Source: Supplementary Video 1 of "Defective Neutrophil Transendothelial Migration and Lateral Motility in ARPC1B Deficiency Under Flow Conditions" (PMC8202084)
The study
ARPC1B is a subunit of the ARP2/3 complex, which nucleates branched actin filaments. The authors compare blood neutrophils from a patient with ARPC1B deficiency with neutrophils from healthy controls, using endothelial layers under flow, collagen gels and a vessel-on-a-chip.

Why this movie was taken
It is the direct comparison under physiological flow. A monolayer of human umbilical vein endothelial cells (HUVECs), grown on fibronectin and treated overnight with TNF-α to mimic inflammation, is seen in the grey transmitted-light image. Control (green) and patient (red) neutrophils, labelled with different fluorescent dyes (DiD or calcein-AM; which dye is which is not stated), are perfused together over it. The colours mark cell identity only; endothelial junctions are not labelled. Single panel, scale bar 80 µm. Perfusion lasts 45 min; the printed clock (h:min:s) runs from 0:00:00 to about 0:42:22. The first frame shows no neutrophils.

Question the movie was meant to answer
How do control and patient neutrophils interact with and move relative to inflamed endothelium under flow, and do the two differ?

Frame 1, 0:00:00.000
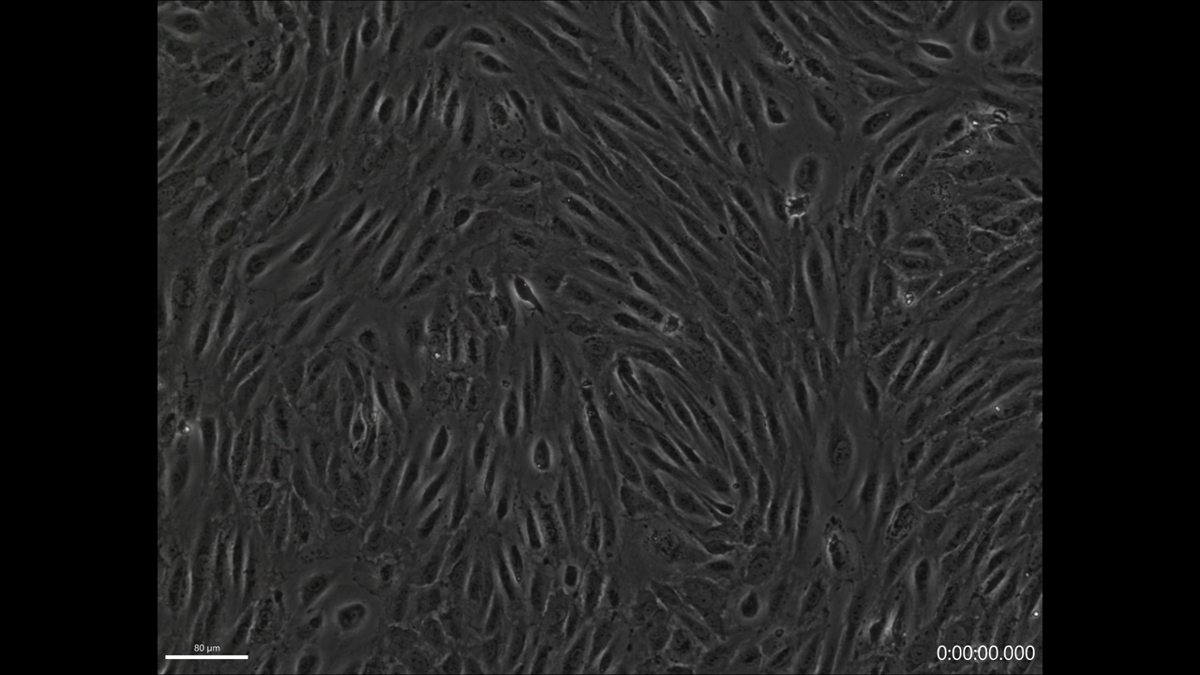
The endothelium is primed to capture neutrophils but has met none yet: the frame shows only HUVECs, with no labelled cells on them. The layer looks essentially continuous, a mosaic of spindle-shaped cells packed in swirling streams, with broader, flatter cells between. Neighbouring cells share an orientation but the layer as a whole has no single axis, so local packing probably sets their alignment more than flow does. Overnight TNF-α is known to elongate HUVECs, which fits these shapes, although there is no untreated layer for comparison. A few rounded or refractile cells may be stressed or dying.

In other work, TNF-α makes endothelium display E-selectin, ICAM-1, VCAM-1 and chemokines, none of them visible here. Selectins slow passing neutrophils, chemokines activate their β2 integrins, and the arrested cells spread, crawl and squeeze across, mostly at junctions. ARP2/3 builds the branched actin that pushes out a broad leading edge, and ARPC1B is its main ARPC1 isoform in blood cells. Selectin capture should depend little on that network, while spreading, crawling and crossing may depend on it heavily. Perfusing control and patient neutrophils together exposes both to the same endothelium and shear, so a difference in behaviour would point to the neutrophils themselves.

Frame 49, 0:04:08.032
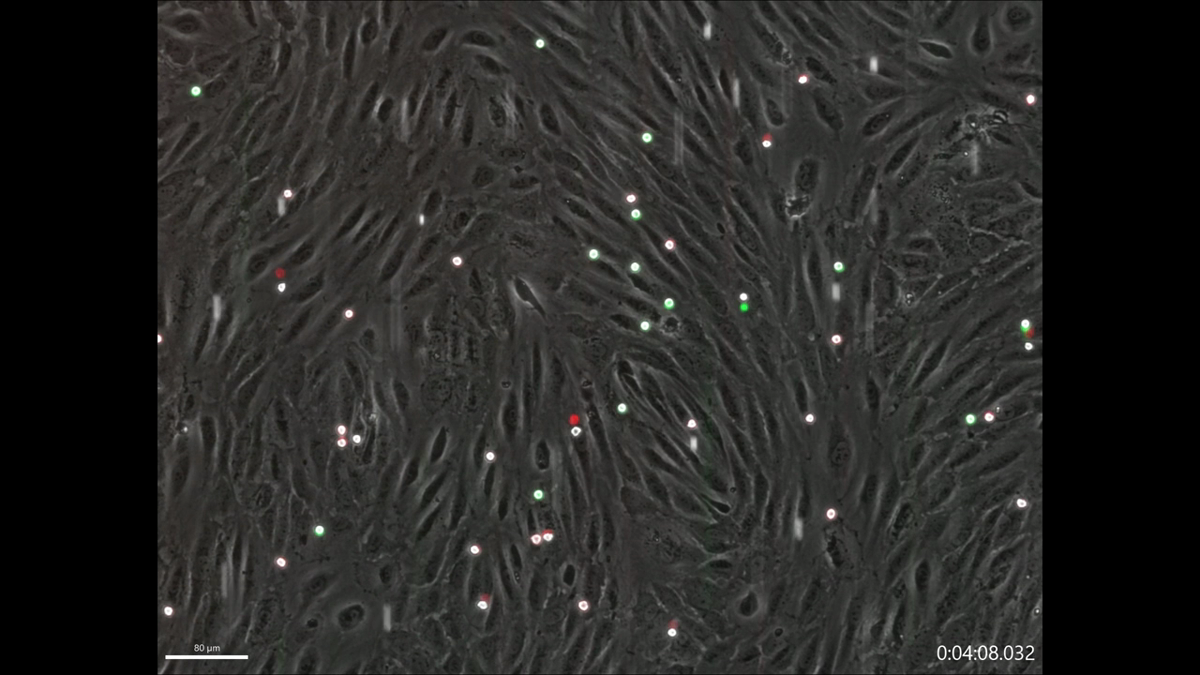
Inflamed endothelium is now capturing neutrophils of both genotypes, and quickly: the layer was still empty at 2:45, the first few cells were on it by 3:26, and roughly forty are there at 4:08. Uncaught cells pass as grey streaks, all along one axis, which gives the flow line. Several captured cells show their dye displaced from their transmitted-light image along that axis. They moved about a cell diameter between exposures, far slower than the streaking cells, so they are probably rolling on selectins. Others show no offset, and one patient cell occupies practically the same spot 41 s apart, suggesting integrin-mediated arrest.

Nearly all captured cells are still round and bright, so they sit on top of the endothelium and have not visibly spread. Patient cells clearly roll and appear able to stop, which supports early capture depending little on ARPC1B. They outnumber controls, but the input ratio is unknown. The HUVEC layer itself looks unchanged.

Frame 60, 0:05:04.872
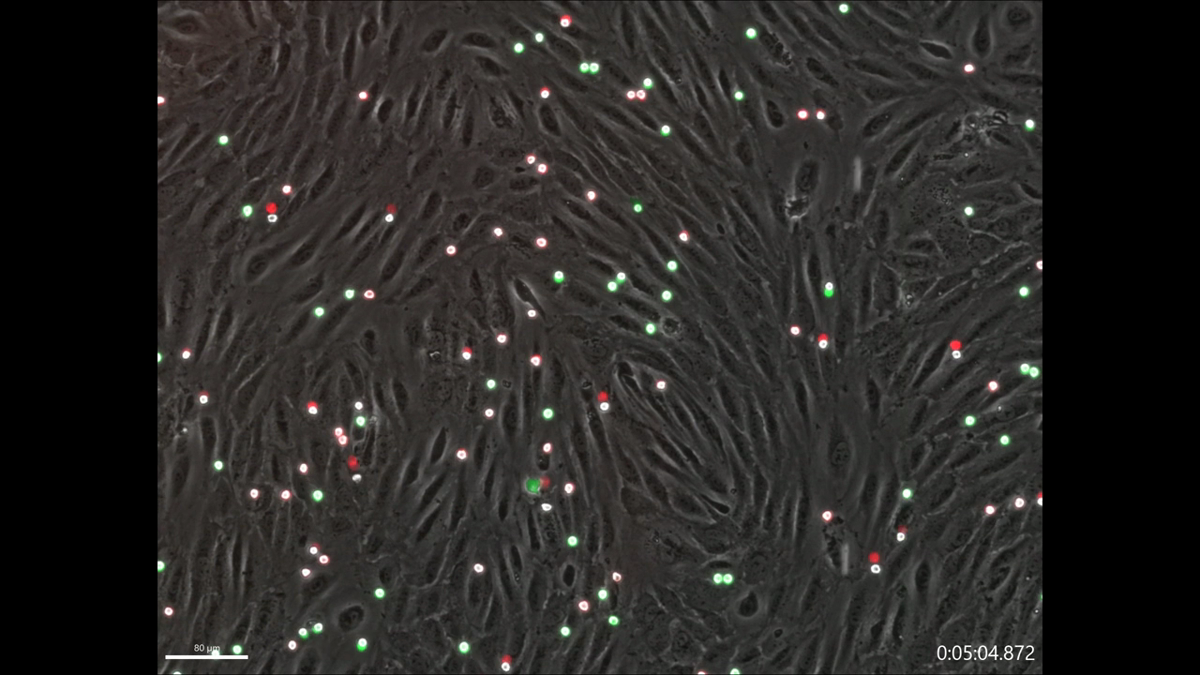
Capture has accelerated: neutrophils on the endothelium have risen from about forty to roughly a hundred in under a minute, so the HUVECs still have plenty of free binding sites. Controls have nearly caught up with patient cells, which suggests their earlier shortfall was chance or uneven arrival rather than poorer capture.

Many sites occupied at 4:08 are now empty, so much of the population is still rolling and being replaced. Firm arrest also continues in both genotypes, as several control and patient cells have barely moved in 57 s, probably held by β2 integrins. Displaced dye still marks rolling cells, more obviously in patient cells, but the two dyes shift in opposite directions, probably from channel timing, so offsets cannot rank rolling speed.

One control has probably begun transendothelial migration. It was round and bright at 4:08; by 4:49 it was a broad, dim footprint with a small bright bead at one edge, and by 5:04 the bead was gone. On TNF-α-treated HUVECs in similar assays, the change from phase-bright to flat and phase-dark is scored as crossing (PMC7888707). The shrinking bead fits the last of the cell body squeezing through, although nothing here marks depth. Nearly all others remain round and bright.

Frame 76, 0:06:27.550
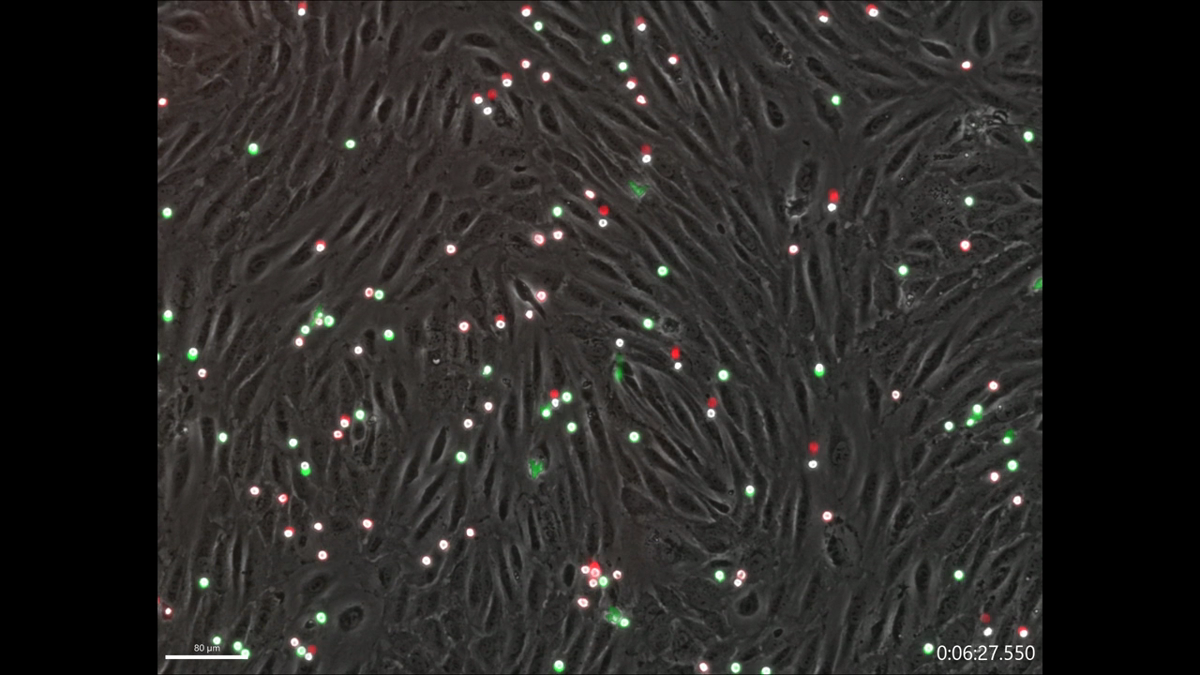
Control neutrophils are moving from arrest into probable transendothelial migration, and the first difference between genotypes appears. About five now have dim, irregular footprints without the bright round outline; one near the centre probably came from a small round cell present at 5:04. The first dark control has changed outline repeatedly and shifted by more than a cell diameter, so it is alive and crawling. In other work with neutrophils under flow, cells on top of the endothelium are white and round, and those underneath are dark and spread (PMC10503216). These controls are therefore probably already beneath the HUVECs, sheltered from shear, although spreading on top is not excluded.

No patient cell has clearly made this change, although several have held almost the same sites for 83 s and remain round. They therefore arrest firmly, and the delay probably lies between arrest and crossing, as expected if ARPC1B helps drive the protrusion that opens a way through. Most controls are still round too, so this is early evidence.

Total occupancy has risen little since 5:04 while many sites changed occupants, so capture and loss are nearly balanced. Patient cells with a few controls have gathered near one dark control, perhaps by neutrophil-neutrophil capture or a locally stickier patch.

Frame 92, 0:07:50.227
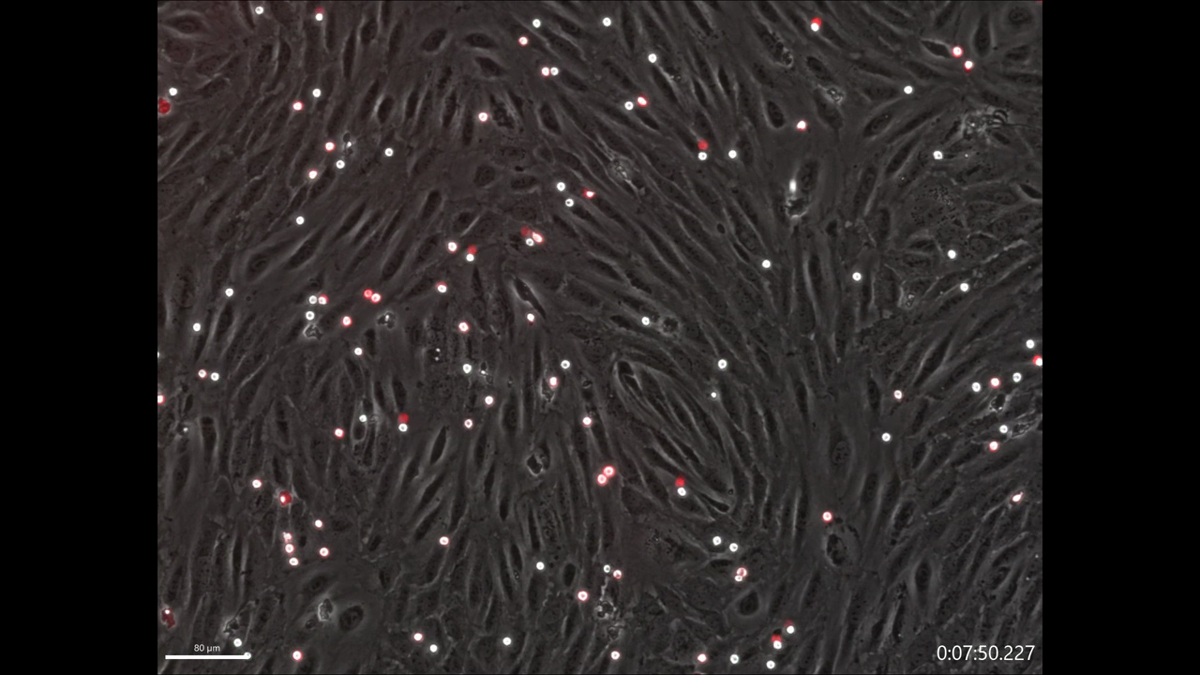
Control neutrophils continue to turn from round and bright to flat and dark, the probable sign of crossing, and the gap between genotypes widens. About eleven have done so by 7:29, roughly one control in five; one round cell near the centre began to extend within 26 s and had a broad, irregular footprint by 7:09. At 7:09 a round patient cell overlies the first dark control and by 7:29 has moved on without stopping, as expected if the control lies under the HUVEC surface, out of the stream.

At 7:50 the control dye is missing throughout, an imaging dropout rather than loss of controls: their round bodies and dark outlines persist in transmitted light. One long-settled control now looks dark inside a bright rim, consistent with a cell below the endothelium.

Most patient cells remain round, including several near their 6:27 sites. A few now look irregular or pointed, one at a site held by a round patient cell at 6:27, so patient crossing may be delayed or reduced rather than absent. Impaired branched-actin protrusion would probably explain this.

The patient-rich cluster has thinned, so it was mostly transient. One elongated control signal near the centre at 6:27 was probably displaced dye from a rolling cell.

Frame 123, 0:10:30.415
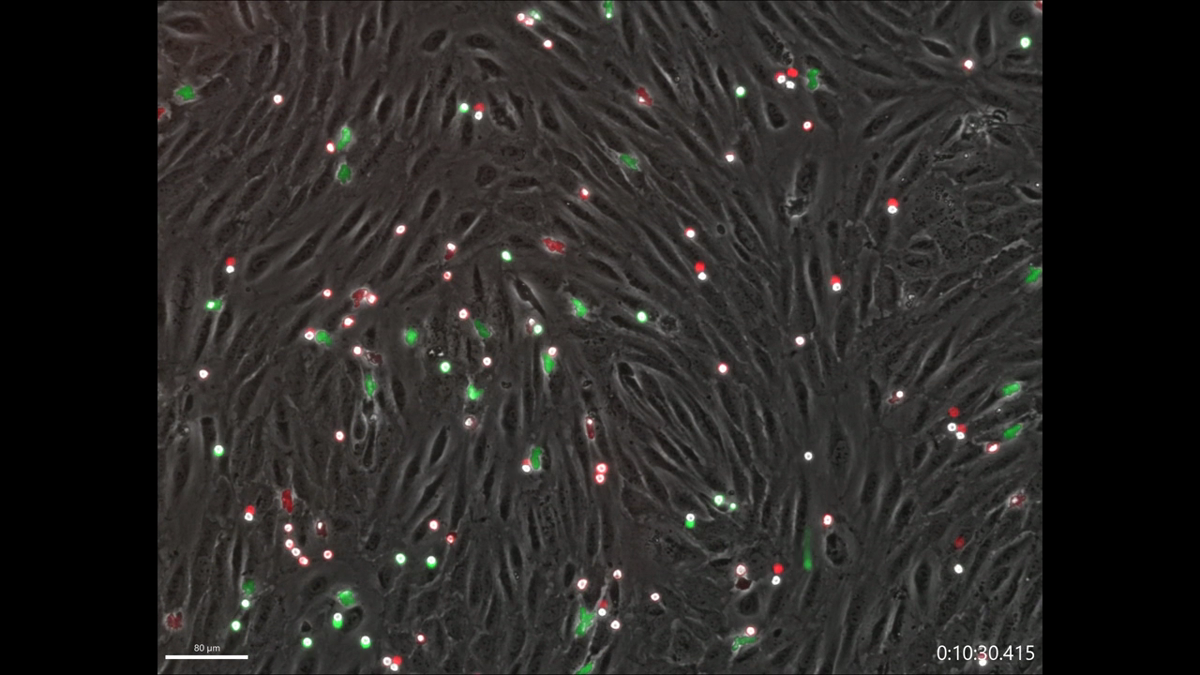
Probable crossing is well under way in controls and has clearly begun in patient neutrophils, so ARPC1B deficiency appears to delay or reduce this step rather than abolish it. Roughly twenty controls, about half of those present, have dark, broad footprints. About ten patient cells do, only about one in seven; the rest remain round. Two patient cells near the centre went from round at 7:50 to irregular or elongated by about 9:38. Residual ARP2/3 containing ARPC1A, or linear actin and myosin, could drive this change.

Adhesion still holds without crossing: a short chain and a touching pair of patient cells have stayed round at nearly the same sites for 2:40. In contrast, dark controls are already mobile. The fastest crawled roughly 40 µm in 140 s, with continual changes of outline, as expected of branched-actin protrusion by cells beneath the endothelium. The few dark patient cells that could be followed moved little.

Rolling cells shifted from control-rich to patient-rich after about 9:30, especially over the sparsely occupied endothelium. These new round arrivals dilute the patient fraction, so it overstates the lag somewhat. Depth is not imaged, so crossing is inferred from the change in contrast.

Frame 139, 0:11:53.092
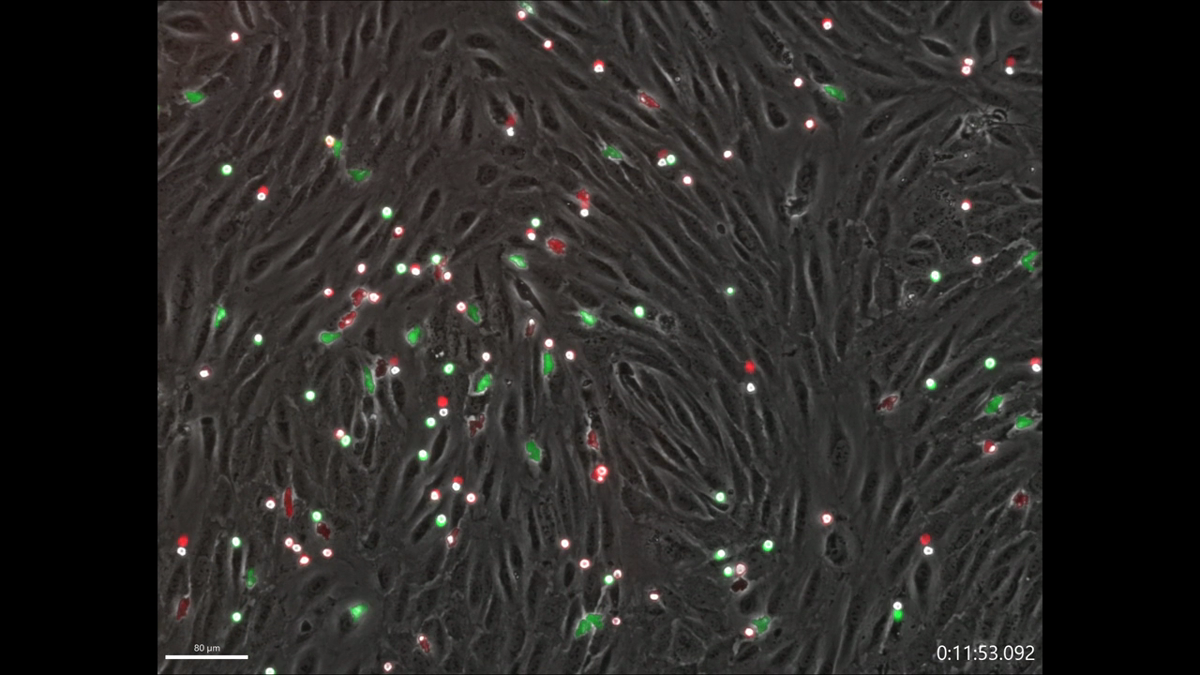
More patient neutrophils are turning dark, so for many the ARPC1B defect looks more like a delay than a block, but they still lag. About 15 have made this probable crossing, roughly one in five of the patient cells present, against little more than twenty controls, or two in five. One patient cell near the centre went from round at 10:30 to dark and flattened by 11:12. Others remain round at held sites, including the touching pair and most of the chain.

A difference in movement after the change is emerging. Several dark controls moved 15–25 µm in 83 s, some in opposing directions along the flow axis, so they are crawling actively rather than being dragged. That fits cells under the endothelium, where shear is weak. Most dark patient cells shifted under about 10 µm, although one moved roughly 15 µm. Linear actin or residual ARP2/3 could carry a cell through yet renew its leading edge poorly.

New round controls have arrived, which dilutes their dark fraction too. Several dark patient cells also have bright rims, as expected of a body wedged between HUVECs and substrate, although a thin cell on top could look similar.

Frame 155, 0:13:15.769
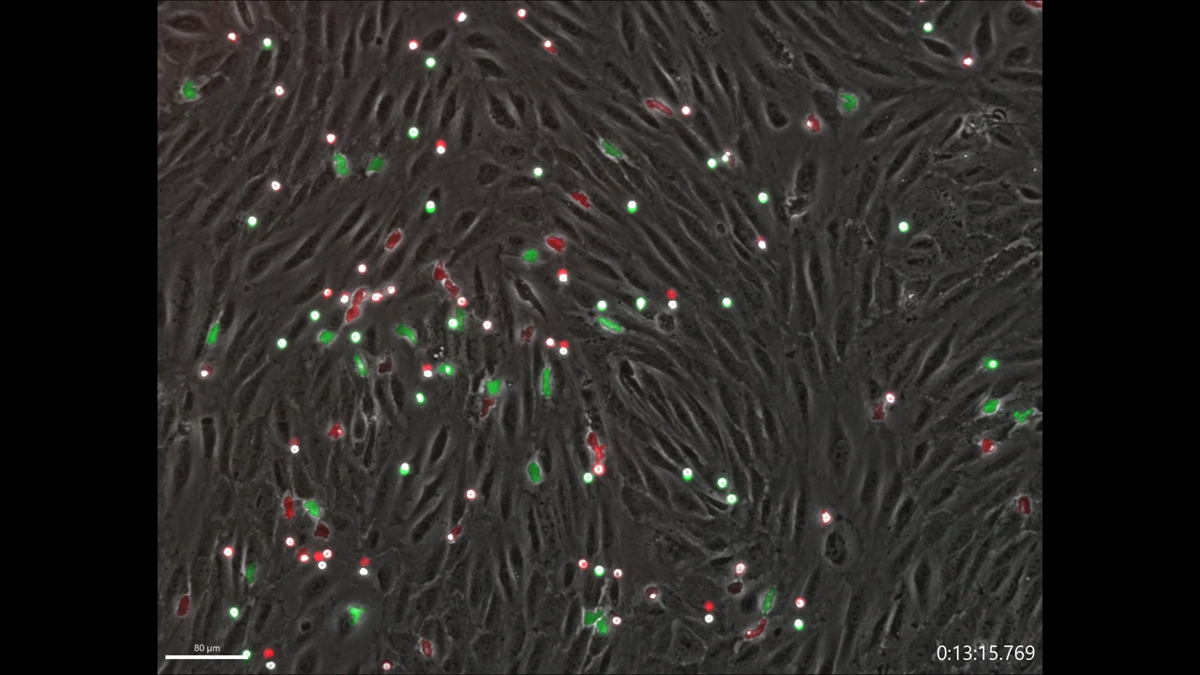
Patient neutrophils have nearly matched controls in number dark and flattened, while the movement difference holds up. About two dozen cells of each genotype have made this probable crossing. More patient cells are present, so their fraction is still lower, just over a third against nearly half. Two patient cells left of centre, round at 11:53, were irregular or elongated by 12:34 and flat by 13:00, so the change can be quick once it starts. The defect therefore probably delays its onset, although some patient cells remain round at held sites.

Several dark controls moved another 15–25 µm in 83 s, in different directions. Most dark patient cells shifted under 10 µm, with exceptions near 13 and 20 µm. Linear actin or residual ARP2/3 may get a cell through without renewing its leading edge efficiently afterwards.

One control near the centre shows the expected course of crossing: its bright portion shrank to one end by 13:00 and was gone by 13:15, leaving a dim body. That fits a cell slipping under the endothelium from front to rear, with the rear last to leave the lumen. The darkest patient cells stayed almost in place, so entry and onward crawling may be separate hurdles.

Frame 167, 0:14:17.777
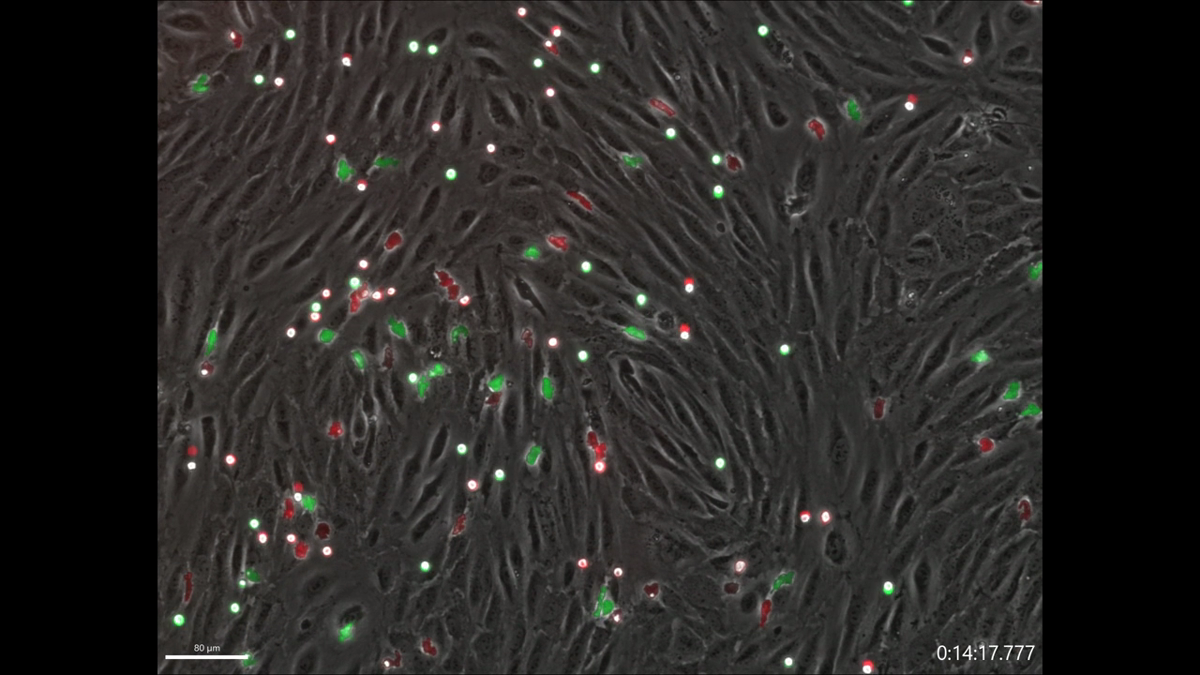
Numbers of dark, flattened cells are near parity, at roughly 25–30 of each genotype, and locomotion now separates them best. The fastest dark controls travelled 20–27 µm in 62 s, some down and others across the flow axis, as expected if branched actin keeps renewing the leading edge. Other controls stayed within 10 µm, so not every one migrates. Most dark patient cells shifted under about 5 µm, although one moved nearly 20 µm, so ARPC1B loss reduces the likelihood of crawling without abolishing it.

One control left of centre shows a whole passage. It was still round at 13:15; by 13:36 a dark front had appeared with the bright body drawn into a bead behind it, and by 14:17 only a dark, elongated cell remained. Crossing in about a minute would fit, with the rear leaving the lumen last. Patient cells at the upper and lower left edges also began to darken, while others stayed round at held sites, consistent with delayed onset.

A dark control left of centre bent into a hooked shape with a dark interior by 13:57. Neutrophils beneath endothelium deform strongly around obstacles such as focal adhesions (PMC8167051), which could shape this hook.

